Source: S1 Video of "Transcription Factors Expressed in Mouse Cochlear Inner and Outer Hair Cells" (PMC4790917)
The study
The authors catalogue which transcription factor genes are expressed in the two types of sensory receptor cell of the adult mouse cochlea, inner hair cells and outer hair cells. They use microarray data from cells collected one at a time (2,000 of each type, mice aged 26 to 30 days).

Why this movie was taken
It illustrates the collection method. Cells are separated from the tissue and sit in a chamber of L-15 medium, which is perfused to wash out debris. The authors select solitary cells of recognisable shape and use a glass suction pipette with controlled pressure. The movie concerns one outer hair cell from the apical turn of an adult mouse cochlea. It is a single greyscale view, apparently transmitted light, with no fluorescent marker described. No genotype or drug treatment is given. Frame interval, playback speed and scale are not stated, and no clock or scale bar is visible in the two frames checked.

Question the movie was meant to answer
How do the pipette, the isolated cell and any nearby material behave during collection of a single cell?

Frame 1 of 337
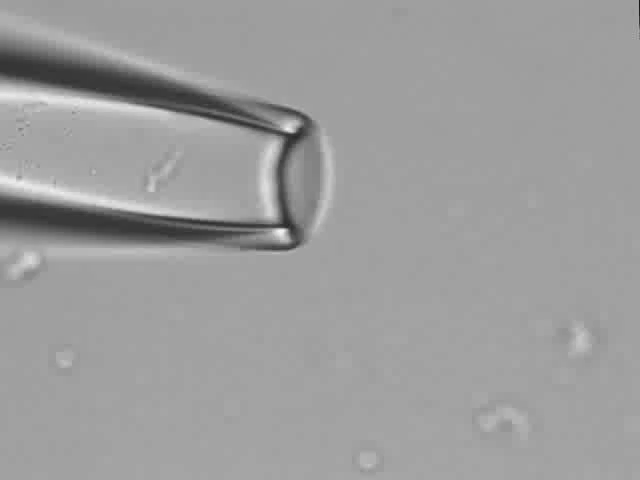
The outer hair cell is the cochlea's mechanical amplifier. In the intact organ, its apical hair bundle opens transduction channels when sound deflects it, and the voltage change drives prestin in the lateral membrane, so the cylindrical cell shortens and lengthens and boosts vibration for the inner hair cells, which carry most of the signal to the brain. Here that circuit has been dismantled: the cell is to be collected free of its supporting cells and nerve endings, bathed in L-15, where a long, cylindrical shape is the main clue to its identity. The experiment asks little of its physiology. Suction must take up one outer hair cell and nothing else, because RNA from other cells or fragments would contaminate the expression profile.

At this moment no outer hair cell is recognisable, either outside the pipette or being drawn in. The glass pipette is in place, and the curved boundary across its mouth is probably the glass rim: a liquid-filled tip under liquid has no air meniscus to show. A slender, rod-like body lies within the pipette's outline. It is about as long as a cell might be but far too thin, with an angled foot and no nucleus, so it is a poor candidate for the outer hair cell; one projection cannot show whether it is on, in or beneath the glass. Small rounded and irregular bodies nearby are probably dissociation debris on the floor below the focal plane, the contaminants that perfusion and careful aim must exclude.

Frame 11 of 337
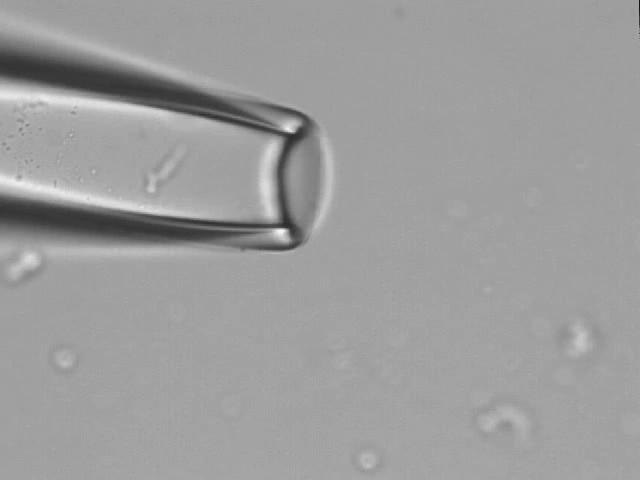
Nothing new can be learned about the system here, because the opening image is simply still on display and only its compression has cleared. The unmoving bodies therefore do not show still fluid, balanced pressure or a cell at rest.

The sharper picture does help identification. The rod-like body within the pipette's outline is a thin shaft with a small angled foot and no nucleus, less like a cylindrical outer hair cell than like a fibre or fragment. No outer hair cell is recognisable yet.

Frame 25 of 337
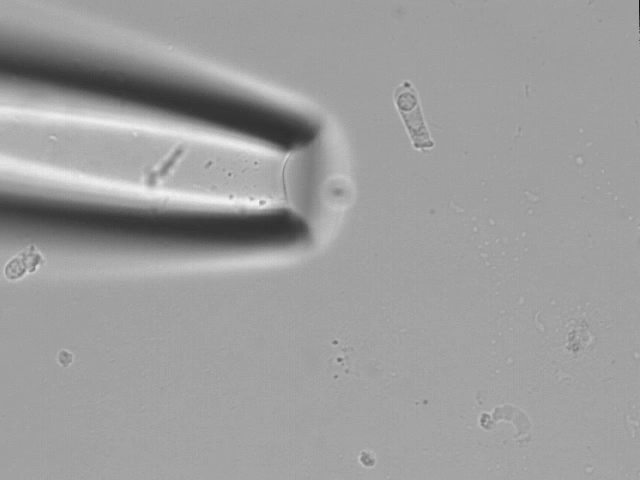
The solitary outer hair cell is now identifiable just outside the pipette mouth: a cylinder with a round nucleus near its base and a flared opposite end, probably the cuticular plate and hair bundle. That polarity distinguishes it from the flask-shaped inner hair cell. Its straight sides suggest that its lateral wall and turgor remain intact, although membrane integrity is untested. A small knob at the base may be attached synaptic debris.

This patch of floor looked empty before, although the surrounding debris could be seen there out of focus and has kept its place, so refocusing onto the chamber floor alone probably does not explain the cell's appearance. Flow or release from the pipette could have brought it in, but its arrival is not seen: the view changes in a single step, so some time is probably missing.

A second, round body has also appeared, closer to the mouth than the cell. It is blurred while the cell is sharp, so it probably hangs above the floor, where any inflow would reach it first. The rod-like body has not moved, and different specks are now sharp near the tip because the focus is lower, as expected if they are stuck to glass that slopes up away from its tip.

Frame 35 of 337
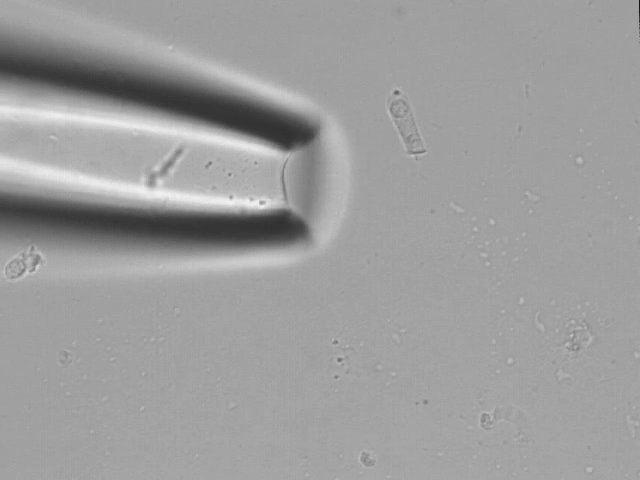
Suction is now acting, and it has probably taken in something other than the chosen cell. The round body that hung at the mouth has gone, and a faint, defocused round shadow has appeared inside the pipette, nearly five cell lengths farther in, where none was seen before. Its route is unseen, and a different body drifting past the glass is possible, but the timing makes it most likely the same body, already drawn in.

The outer hair cell has meanwhile shifted toward the mouth by about one-sixth of its length, keeping its tilt and length while the settled debris stayed put, so it is carried passively rather than contracting. One inflow explains both: a suspended body beside the opening is swept in, while a cell farther out and probably touching the floor is only nudged. Everything changes in one new image, so the speed of neither move can be read.

The cell's basal knob travels with it, so this material is attached and would probably be collected as well. The apical end now shows a thin plate with a fine projection, strengthening the case for a cuticular plate and hair bundle; part of this clarity comes from a focus change.

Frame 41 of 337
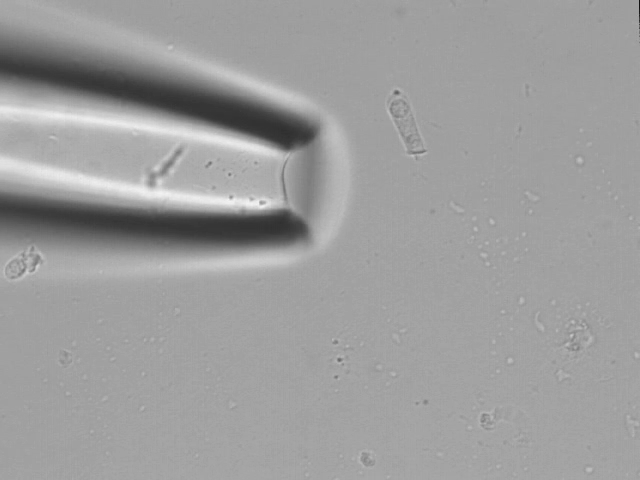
The outer hair cell gives no new information here: the same image stays on display, so its unchanged place does not show that it has come to rest or that suction has stopped. Its basal nucleus, straight sides, flared apical end and basal knob are those of the displaced cell already described.

The faint round shadow deep in the pipette is likewise unchanged in the repeated image. If it is the body that hung at the mouth, the eventual sample already holds something besides this outer hair cell.

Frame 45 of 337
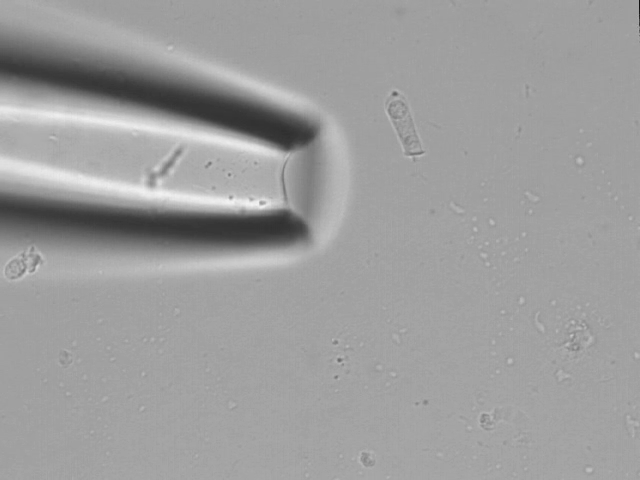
Inflow toward the pipette continues but has weakened. In the one new image of this interval the outer hair cell moves toward the mouth by only about a thirtieth of its length, against one-sixth before. Its base and apical plate move together and its length does not change, so it is carried rather than shortened by prestin. The shift is small but real, because the settled debris does not move with it.

The round shadow deep in the pipette supports this reading: it moves farther in, by up to half a cell length, toward the edge of the view, after covering nearly five in its previous step. Inflow is therefore still running inside the glass. If the images are evenly spaced, the body inside and the cell outside slowed together, which fits eased suction better than the cell gripping the floor. The two lie at different distances from the mouth, however, so their speeds are not strictly comparable.

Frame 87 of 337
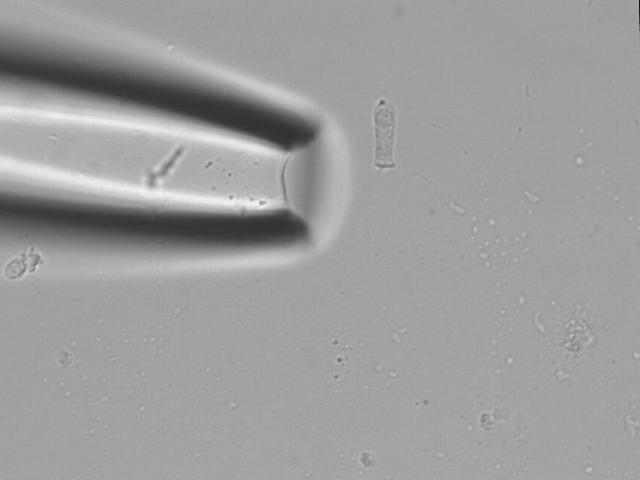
The pull on the outer hair cell is sustained: in each of four successive new images it lies closer to the pipette mouth, and it turns as it goes. It creeps in twice, swings through its largest step, then makes one small further move, so that its long axis is nearly square to the pipette. In all, the apical end travels about half a cell length, roughly twice as far as the base, and the cell turns by nearly twenty degrees. Gentle suction would do this, because converging flow is stronger near the axis of the mouth, where the apical end lies, though uneven grip on the chamber floor or a bath current could also turn the cell. Floor debris stays settled, so the flow is probably weak or local.

The round shadow inside the pipette has passed out of view, probably farther up the lumen, so inflow has continued there too.

The cell's length barely changes and its sides stay straight, so it is being carried passively rather than contracting. Its nucleus looks less distinct, probably from roll or focus, and the basal knob remains attached.

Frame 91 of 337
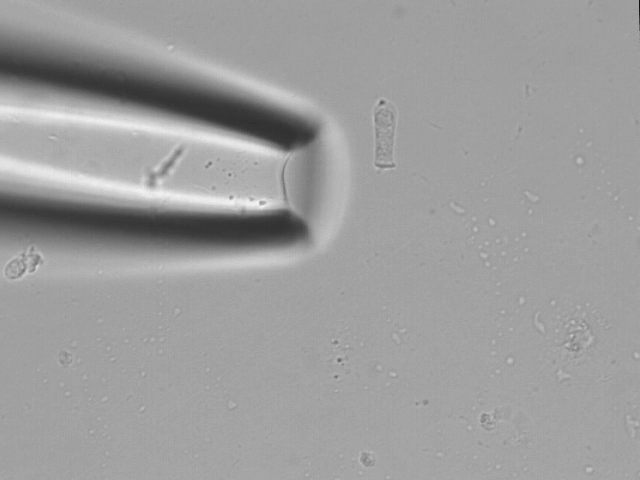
No new view of the outer hair cell appears in this short interval: the previous image is still on display. The unchanged position is therefore not evidence that the flow has eased or that the chamber floor is holding the cell.

The image that remains shows a cell that has been turned broadside to the pipette yet keeps its straight sides, flared apical plate and attached knob, with no swelling or blebbing. A rounded outline, probably the nucleus, is still recognisable near the base, so its lower contrast need not mean any change in the nucleus itself.

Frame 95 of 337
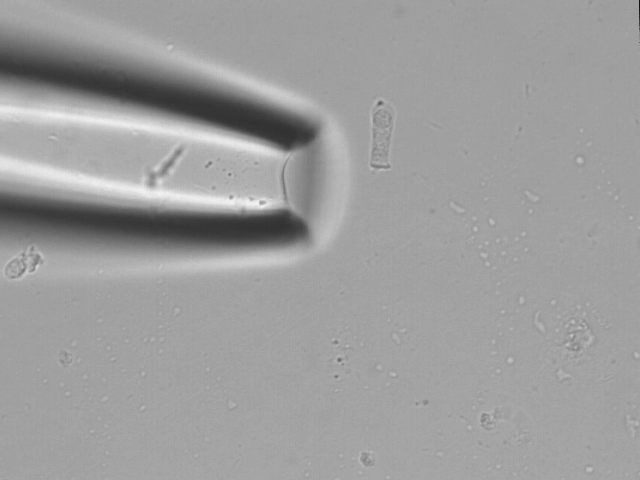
The outer hair cell continues its passive approach to the pipette: in the one new image of this interval it has shifted slightly toward the mouth, the apical plate again moving about twice as far as the nucleated base. This repeat of the larger swing's pattern favours continuing weak suction over a flow that has ended. Fluid converging on the mouth would pull harder on the apical end, which lies nearer the pipette axis. Stronger contact at the base, perhaps through its knob, could produce the same turn. Settled debris and the specks within the pipette's outline do not move, so they are probably stuck, or the flow is too weak to shift them.

The turn is slight, but if it continues it would bring the cell in apical end first, its narrow profile facing the opening. Its length and straight sides are unchanged, and the round nucleus is clearer near the base, so nothing suggests contraction or damage.

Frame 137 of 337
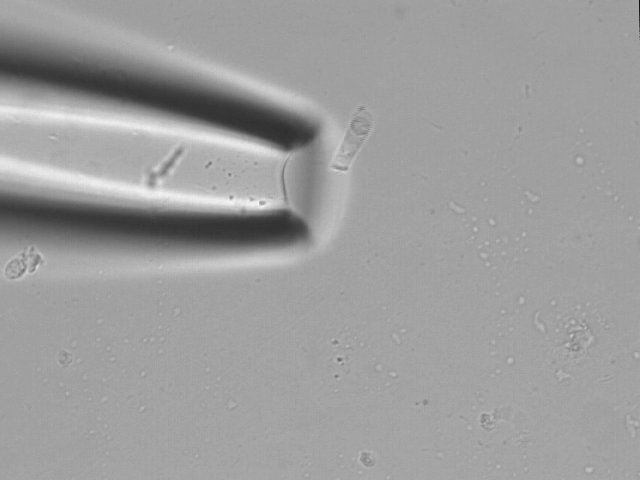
The outer hair cell is now being drawn quickly toward the pipette, apical end leading, but it did not turn steadily to get there. In successive new images its apical end first gains on the base, then the whole cell shifts inward without turning, and then the base catches up while the apical end stays put, undoing a few degrees of the turn. Only the last image brings the large step: the apical end jumps nearly half a cell length, about three times as far as the base, and the flared end lies over the blurred outer edge of the glass tip. The cell's edges are serrated there, probably because interlaced video caught two positions in one image, so it is moving as the picture is taken.

Inflow speeds up steeply near an opening, so the leading end would be pulled hardest once close to it; the operator may also have increased suction. The brief reversal means that distance from the mouth alone does not set the turn. Shifting contact with the floor, rolling or a fluctuating flow probably contributes. A general bath current is less likely for the last step, because it aims the cell at the mouth while settled debris stays put.

The cell's length is nearly unchanged and its nucleus is still visible, so it is being carried passively. The basal knob is fainter but still present.

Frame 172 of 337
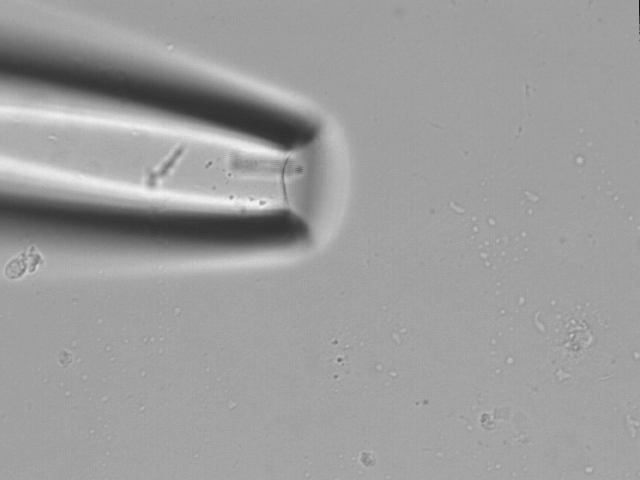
Suction has now captured the outer hair cell. It pivots apical end first into the mouth, then runs in along the pipette axis until only its base, with a small dark spot that is probably the knob, trails at the opening. Converging inflow explains both turn and alignment: the leading end enters the fastest stream and the base swings in behind. The cell blurs as it enters, probably from motion and from being lifted off the floor's focal plane.

The nucleus stays visible until entry, and length changes little within the blur, so neither rupture nor contraction is evident. No other body visibly follows it in. The curved boundary does not bend as the cell crosses, supporting a glass rim, and the unmoved specks are probably stuck to the glass or outside its lumen.

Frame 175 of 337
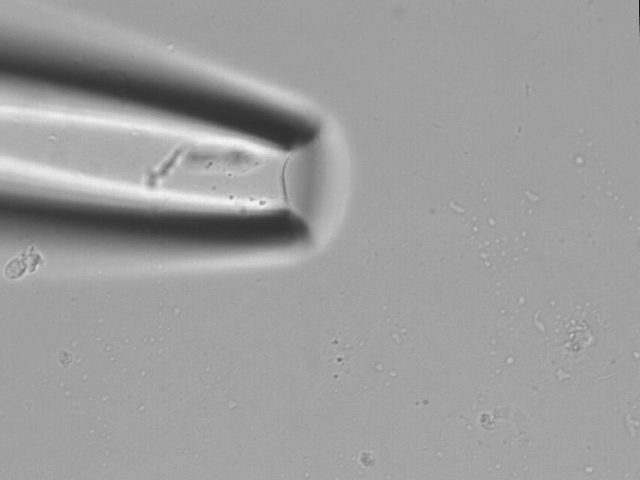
The outer hair cell is now wholly inside the pipette: suction has carried it inward by somewhat more than half its length, apical end leading, and its base has cleared the rim. The cell's edges are no longer serrated, so it was probably moving more slowly when this image was taken; the operator may have eased suction, or the flow may be slower behind the mouth.

The cell's length is about the same, and a darker swelling near its tapered base is probably the nucleus. Entry has therefore caused no obvious collapse or contraction, although a soft outline cannot rule out small tears. The basal knob, last seen crossing the opening with the cell, cannot be picked out now: the dark spot at the base coincides with a speck that was already there. The knob was probably collected too, but its attachment is no longer visible.

The specks and the rod-like body stay put and sharper as the cell passes them, so they are stuck to the glass or outside the lumen; floor debris has not followed. With serration gone, the cell's remaining blur is more likely height above focus than motion.

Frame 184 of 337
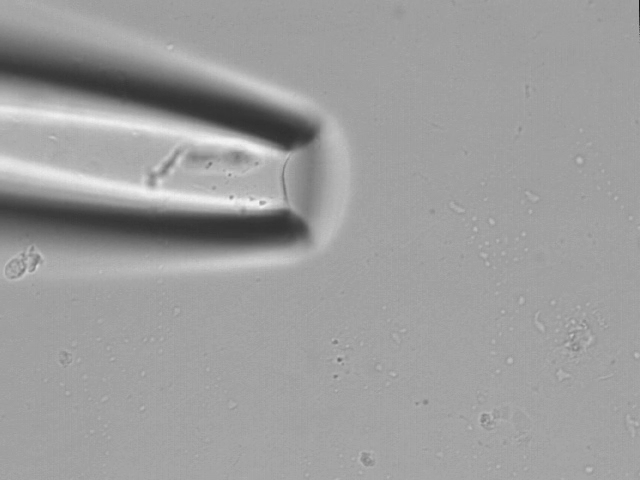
The outer hair cell offers no new evidence here, because the image of it just inside the pipette is still on display. Its unchanged place does not show that pressure was balanced, that it stuck to the glass or that the rod-like body stopped it, although the two meet or overlap in projection.

In that image the cell keeps an elongated form with a darker swelling, probably the nucleus, near the base, and its soft outline leaves membrane integrity untested. Nothing has followed it from the floor, but the round body probably taken up earlier means the pipette may already hold more than this cell.

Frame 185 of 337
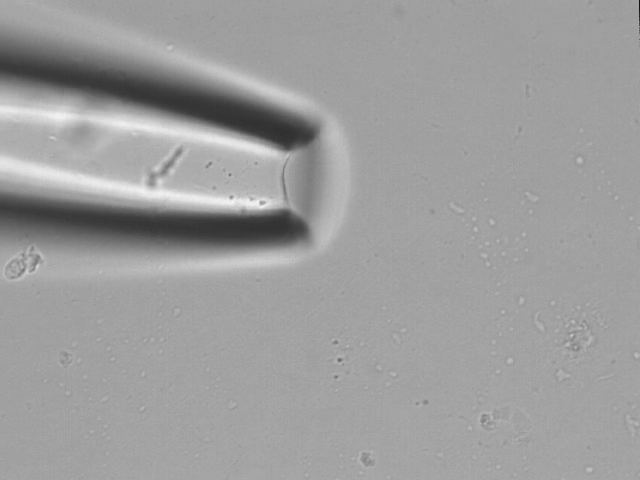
Suction is still carrying the outer hair cell up the pipette. In one displayed step it leaves its place behind the mouth, and a blurred dark body appears about two cell lengths deeper, close to one wall. This is almost certainly the same cell, since it vanishes from the old position as the body appears, but its path between the two is unseen. The pipette probably slopes upward from the chamber floor, so the cell loses focus as it travels inward, and motion may add to the blur. Its outline, length and nucleus can no longer be read, so its condition cannot be judged.

The rod-like body and specks do not move as the cell leaves, so the rod did not hold it, and both are probably stuck to the glass or beneath it. No floor debris follows the cell in.

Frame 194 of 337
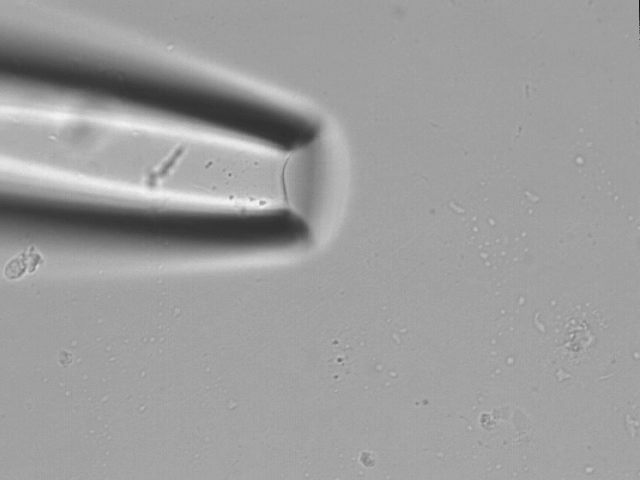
The outer hair cell cannot be followed any further here, because the image of it as a blurred body deep in the pipette is still on display. Its unchanged place near the wall does not show that suction has been balanced or that the cell rests against the glass.

The cell is too far out of focus for its length, nucleus or membrane to be judged, and the repeated image cannot separate blur from height and blur from motion.

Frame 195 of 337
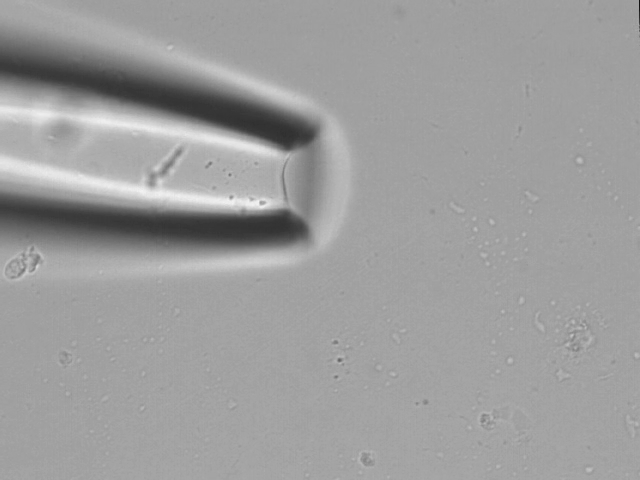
The outer hair cell is still moving up the pipette, but probably far more slowly. In the one new image its blurred body lies a small step farther inward along the same wall, roughly a third of a cell length, against about two in the previous step. The last displayed moves came about ten frames apart, so if each image stands for a similar time, the cell has decelerated sharply. The operator has probably eased suction; drag against the wall could add to it. The round body taken in earlier also made only a short step once it was this deep, so slow flow in this part of the lumen is another possibility.

A faint second shadow at the wall shifts with the cell, probably its image refracted by the curved glass, which supports its being inside. The body looks rounder, but defocus or tilting of the cylinder toward the viewer could do that, so it is not evidence of swelling. Specks, rod and floor debris stay put.

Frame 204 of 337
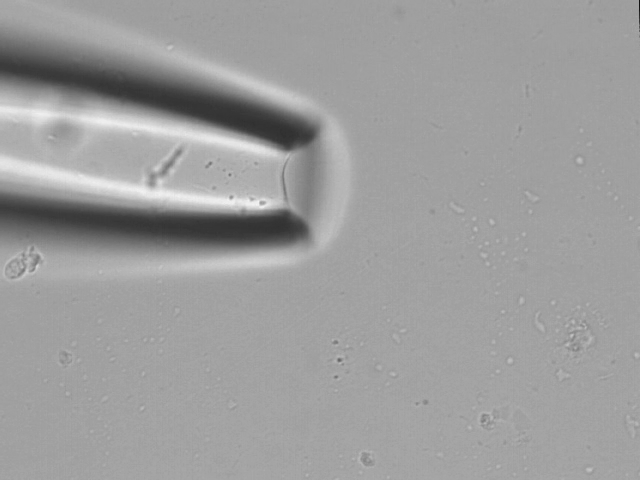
The outer hair cell shows no further movement because no new image of it appears: the blurred body deep in the pipette is exactly as it was at the last small step. Whether suction has since been balanced, eased or kept up cannot be told, and no sideways settling or rolling is visible.

The cell remains a rounded, defocused shadow, so its nucleus and membrane cannot be judged. Its last seen moves, about two cell lengths and then a third, still favour a slowing of the inflow once it was inside.

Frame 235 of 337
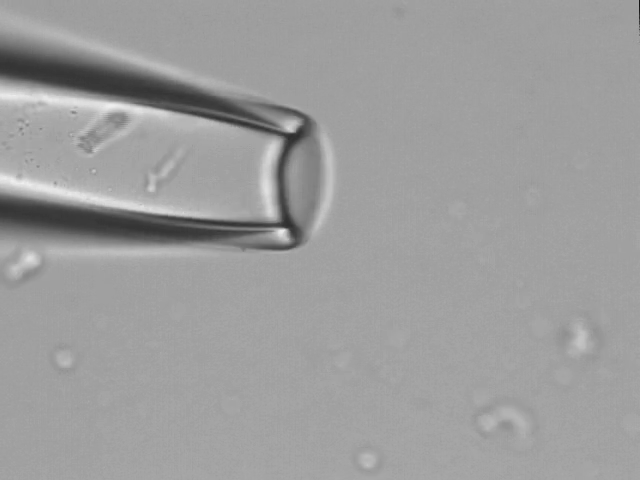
The outer hair cell has survived entry with its cylindrical form intact. As focus is raised off the floor and into the pipette, in two steps, the rounded shadow resolves into a straight-sided cylinder lying obliquely across the lumen, so the earlier roundness was defocus rather than swelling. Its blunter, darker inner end is probably apical, as expected from its entry. A rounded dark zone fills the end nearer the mouth, where the nucleus should lie; no hair bundle is clear, and membrane integrity remains untested.

Between the two refocused images the cell also shifts back toward the mouth by roughly a third of its length. The rod-like body and rim barely move, so refocusing does not explain this, and serrated edges in both images show that the cell is moving. The operator has probably let the pressure turn slightly outward; sinking along the sloping lumen could contribute. No expulsion is visible.

The rod sharpens as the floor debris blurs, so it lies above the floor, probably on the pipette glass. Specks come into focus progressively farther back, supporting an upward slope.

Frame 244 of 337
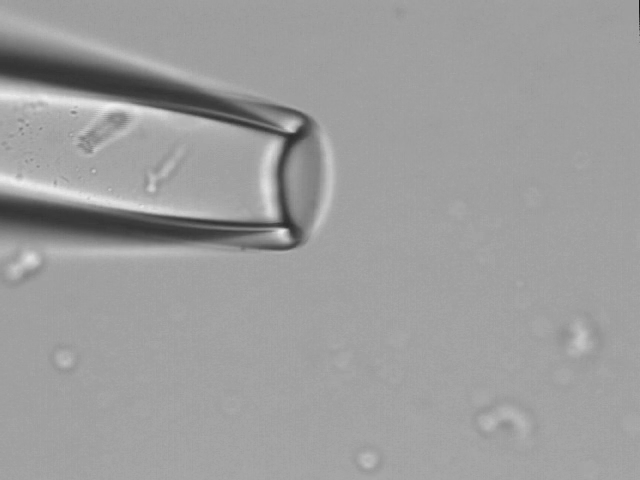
The outer hair cell gives no new information about movement: the same image is still shown, with exactly the same motion serration on its edges, which a cell truly at rest would not have. The outward drift may have stopped or may be continuing.

The cell's form supports its orientation. The rounded, darker zone at the end nearer the mouth is probably the nucleus of a cell that entered apical end first, blurred by motion and focus, and the straight sides between the two ends show no obvious collapse or blebbing. Membrane integrity remains untested. The rod-like body lies apart from the cell in this view.

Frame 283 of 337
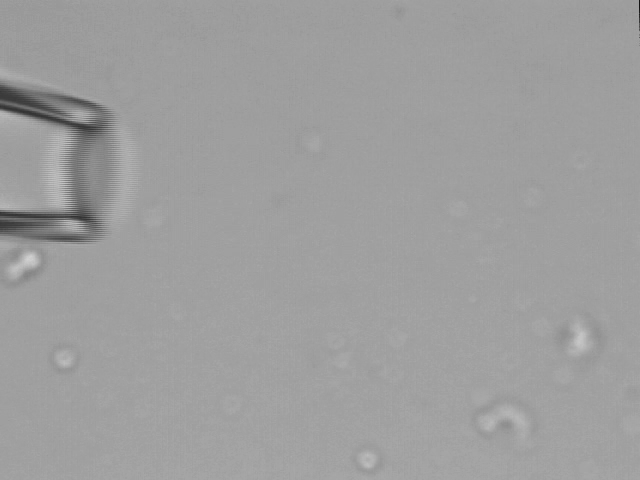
The outer hair cell is now being carried away inside the withdrawing pipette, the step that separates it from the other dissociated material. In one new image the pipette has pulled back past where the cell lay, and its serrated rim shows it is still moving. The cell must have travelled with the glass, since no cylinder is left on the vacated floor or seen leaving the mouth, but it is now out of view and its condition cannot be followed.

Settled debris has not shifted, so the pipette moved rather than the stage, and its wake is too weak to dislodge these bodies. One small bright speck lies well over half a cell length nearer the pipette's path than before; if it is the same speck, it is suspended and drifts with the fluid. Faint round bodies uncovered near the old tip position were left behind.

The rod-like body has also left its place, confirming that it is attached to the pipette. If it is biological and comes loose on expulsion, it could add foreign material to the sample, as could the round body probably taken in before the cell.

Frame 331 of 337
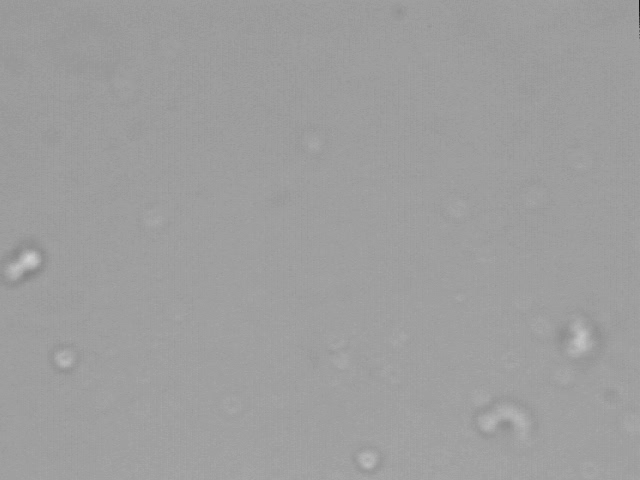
The outer hair cell has been separated from its surroundings: in the next new image the pipette has left the field altogether. No cylindrical cell lies on the floor it uncovered, so the cell almost certainly went with the glass. A loss beyond the field cannot be excluded, and neither its nucleus nor its membrane can be checked now.

The larger debris stays behind in its original places, including the two-lobed body that lay right beside the pipette wall, so neither suction nor withdrawal visibly swept settled material along. That is the purpose of picking a solitary cell: these bodies will not add RNA to its profile. One small bright speck drifts by about a fifth of a cell length, probably suspended in a weak residual current; the other faint bodies hold their places.

The selectivity is still incomplete, because the basal knob and the rod on the glass probably left with the cell, and a round body seems to have entered before it. In other work with this technique, several cells are gathered before they are transferred to RNAlater, 4 to 5 in one protocol [PMC6174830] and about 20 to 30 in another [PMC9069708], so this cell need not be expelled at once. Expulsion is not seen here.

